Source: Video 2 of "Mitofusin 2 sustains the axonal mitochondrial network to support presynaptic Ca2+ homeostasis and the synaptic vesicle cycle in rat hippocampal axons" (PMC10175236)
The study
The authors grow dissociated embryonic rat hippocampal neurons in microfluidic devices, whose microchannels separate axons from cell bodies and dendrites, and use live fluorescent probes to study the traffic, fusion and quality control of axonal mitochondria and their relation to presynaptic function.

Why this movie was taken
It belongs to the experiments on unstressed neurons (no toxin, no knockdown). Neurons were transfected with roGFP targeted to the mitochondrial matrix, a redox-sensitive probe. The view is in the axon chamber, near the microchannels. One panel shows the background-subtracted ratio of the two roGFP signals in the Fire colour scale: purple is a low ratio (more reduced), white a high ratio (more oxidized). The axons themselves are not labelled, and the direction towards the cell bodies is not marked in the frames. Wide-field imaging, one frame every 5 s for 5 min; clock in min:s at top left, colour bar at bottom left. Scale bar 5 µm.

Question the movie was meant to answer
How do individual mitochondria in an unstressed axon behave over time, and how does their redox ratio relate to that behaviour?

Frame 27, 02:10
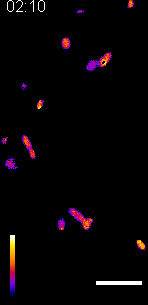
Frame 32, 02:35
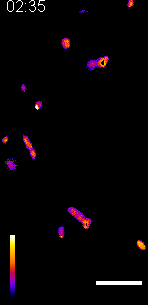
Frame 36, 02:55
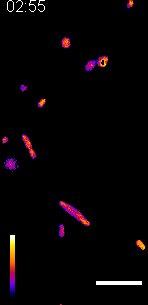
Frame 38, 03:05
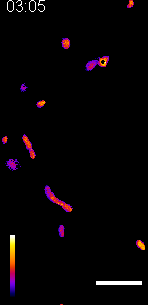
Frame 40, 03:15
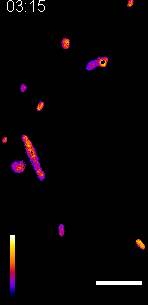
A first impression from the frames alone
A moving mitochondrion picks up a stationary one, tows it about 7 µm and drops it at a new anchoring place. The frames show the rod nearly stationary for two minutes. It abuts the traveller at 02:10, swings into line behind it by 02:55, is carried at up to about 0.8 µm/s, and is left behind at 03:20 while the front runs on. The pieces match the original lengths, so the break lies near the original junction. The release comes as the front passes the anchored constricted mitochondrion, and the rod then holds its new place to the end. Inference: a load-bearing but breakable link lets one mitochondrion's motors relocate another, and a crowded spot may strip it off. A brief fusion followed by fission at the same site is the main alternative. Fusion and fission between moving and stationary mitochondria are known; towing to a new station is less commonly considered.

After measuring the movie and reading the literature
Moving mitochondrion carries a stationary one, then separates
In one event in an unstressed nerve fibre, a long moving mitochondrion joined a short resting one, carried it about 7 µm and left it in a new place, which the paper already shows as a fusion followed by a division, although the two halves kept different redox signals for the first minute.

This is one event, already published, and the mechanism cannot be tested with these files: there is no membrane marker, no photoactivated partner and no knockdown movie.

The event itself is real. A short mitochondrion rests at one place for over two minutes, wandering less than a pixel. A longer traveller reaches it at 02:10 and they form one Y-shaped object. The rod pivots into line over 45 s, barely moves until 03:00, then covers about 7 µm in three frames (0.43, 0.11 and about 0.81 µm/s). By 03:20 the traveller has gone on, and a rod of unchanged length (1.40 and 1.39 µm) stays 7.1 µm away to the end. The first reader's observation holds, except that transport lasts about 15 s.

The source paper shows exactly this in Figure 2F: fusion, a small movement, equilibration, division. Figures 1, 3 and 4 add no other towing event. Combined fusion and fission between moving and stationary axonal mitochondria is also documented in fly axons. I found no repeat in two other movies; the position-time plot of Movie 1 was blank for tows while the same plot shows the Movie 2 event. Movie 3 is a weak negative.

One detail is missing from the paper's account. In 13 of 13 joined frames, 02:10 to 03:10, the rear part is more oxidized than the front, by 0.104 of the colour scale, without decay (p = 0.51 for trend). This survives using only midline pixels, and the lone traveller has no such step. After separation the gap has shrunk from about 0.10 to about 0.02: the rod falls and the traveller rises, beyond the 4-7% decline of three bystanders. Matrix GFP spreads within about 2 s in HeLa mitochondria, so a freely open matrix is hard to reconcile with a minute-long step. A narrow neck could explain it.

The best reading is a mechanical link first, matrix exchange late, then division. That partly supports the first reader's load-bearing link. Three things count against parts of it: the ratios converge, so a pure tow without exchange is unlikely; area shifts slightly from traveller to rod, so the break may not lie at the original junction; and the displayed ratio drops when objects blur, so some of the rod's fall may be focus. The moment of mixing is hidden by overlap with a third mitochondrion, and stripping by that mitochondrion rests on one coincidence.

The decisive check is open to the authors: the two raw roGFP channels along the pair's axis, frame by frame, for all of the several fusion events they mention.

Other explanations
1. Full fusion at 02:10, movement, fission (the paper's reading). For: convergence, area shift, a common process. Against: the step persists undiminished to 03:10 (13/13 frames). A constricted neck would rescue it. About 0.3.
2. Pure tether, no exchange at all. For: equal lengths, persistent step, blur sensitivity. Against: rod and traveller change in opposite directions and converge; the rod's fall survives width matching. About 0.15.
3. Two independently driven mitochondria on parallel tracks or overlapping axons. For: axons unlabelled, wide field; Movie 1 shows such an overlap without exchange. Against: the rod is still for two minutes, pivots in contact, then moves and stops with the traveller, without a visible gap in frames 27-39; convergence. About 0.1.
4. A different object at the drop site. Against: nothing there before, nothing left at the old site, same length. Below 0.05.
5. Stripping by the anchored constricted mitochondrion: one coincidence (n = 1), shared axon unknown. Untested; not claimed.

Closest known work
Nearest: PMC10175236 (opened), the same event described as fusion, short movement, equilibration, division. What is left is the time course: the ratio step lasting through the first minute, in one event.
PMC4705540 (opened): fly axons; 35 fusion/fission events, 27 between stationary and moving mitochondria, combined fusion-fission with size transfer; none after dOpa1 knockdown. Same class; carriage of the stationary partner not described in passages read.
PMC3981180 (opened): contiguous mitochondria couple without matrix protein mixing; says that kiss-and-run (Liu et al. 2009) exchanges soluble matrix proteins and promotes mobility. No towing in passages read. Liu et al. 2009 was not found in the search and not read.
PMC8216566 (opened): model of transient fusion or stop/restart exchange; in the fusion model the stationary partner stays in place.
Seen only as search openings: PMC3359327 (fusion-then-fission pairs in HeLa/MEF), PMC11318672 (mitochondria hitchhiking on ER).

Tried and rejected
Duplicate frames: none. Step as an edge or blur artefact: rejected for the most part, since it persists with midline pixels only and with similar half-widths; front is somewhat wider in frames 33-35. Step as an intrinsic gradient: rejected, lone traveller lacks it before and after. Bleaching: three bystanders fall 4-7%, less than the rod. Blur as cause of the rod's fall: weakened by width matching, not excluded. Bright tips in frames 26 and 37 look like channel-timing artefacts of motion (inference) and were not interpreted. Mixing moment from frame 40: not resolvable because of overlap. First reader's "carried" for over a minute: narrowed, real transport is about 15 s. Repeat in Movies 1 and 3: none found. An early script crashed on a control object and was rerun as a check.

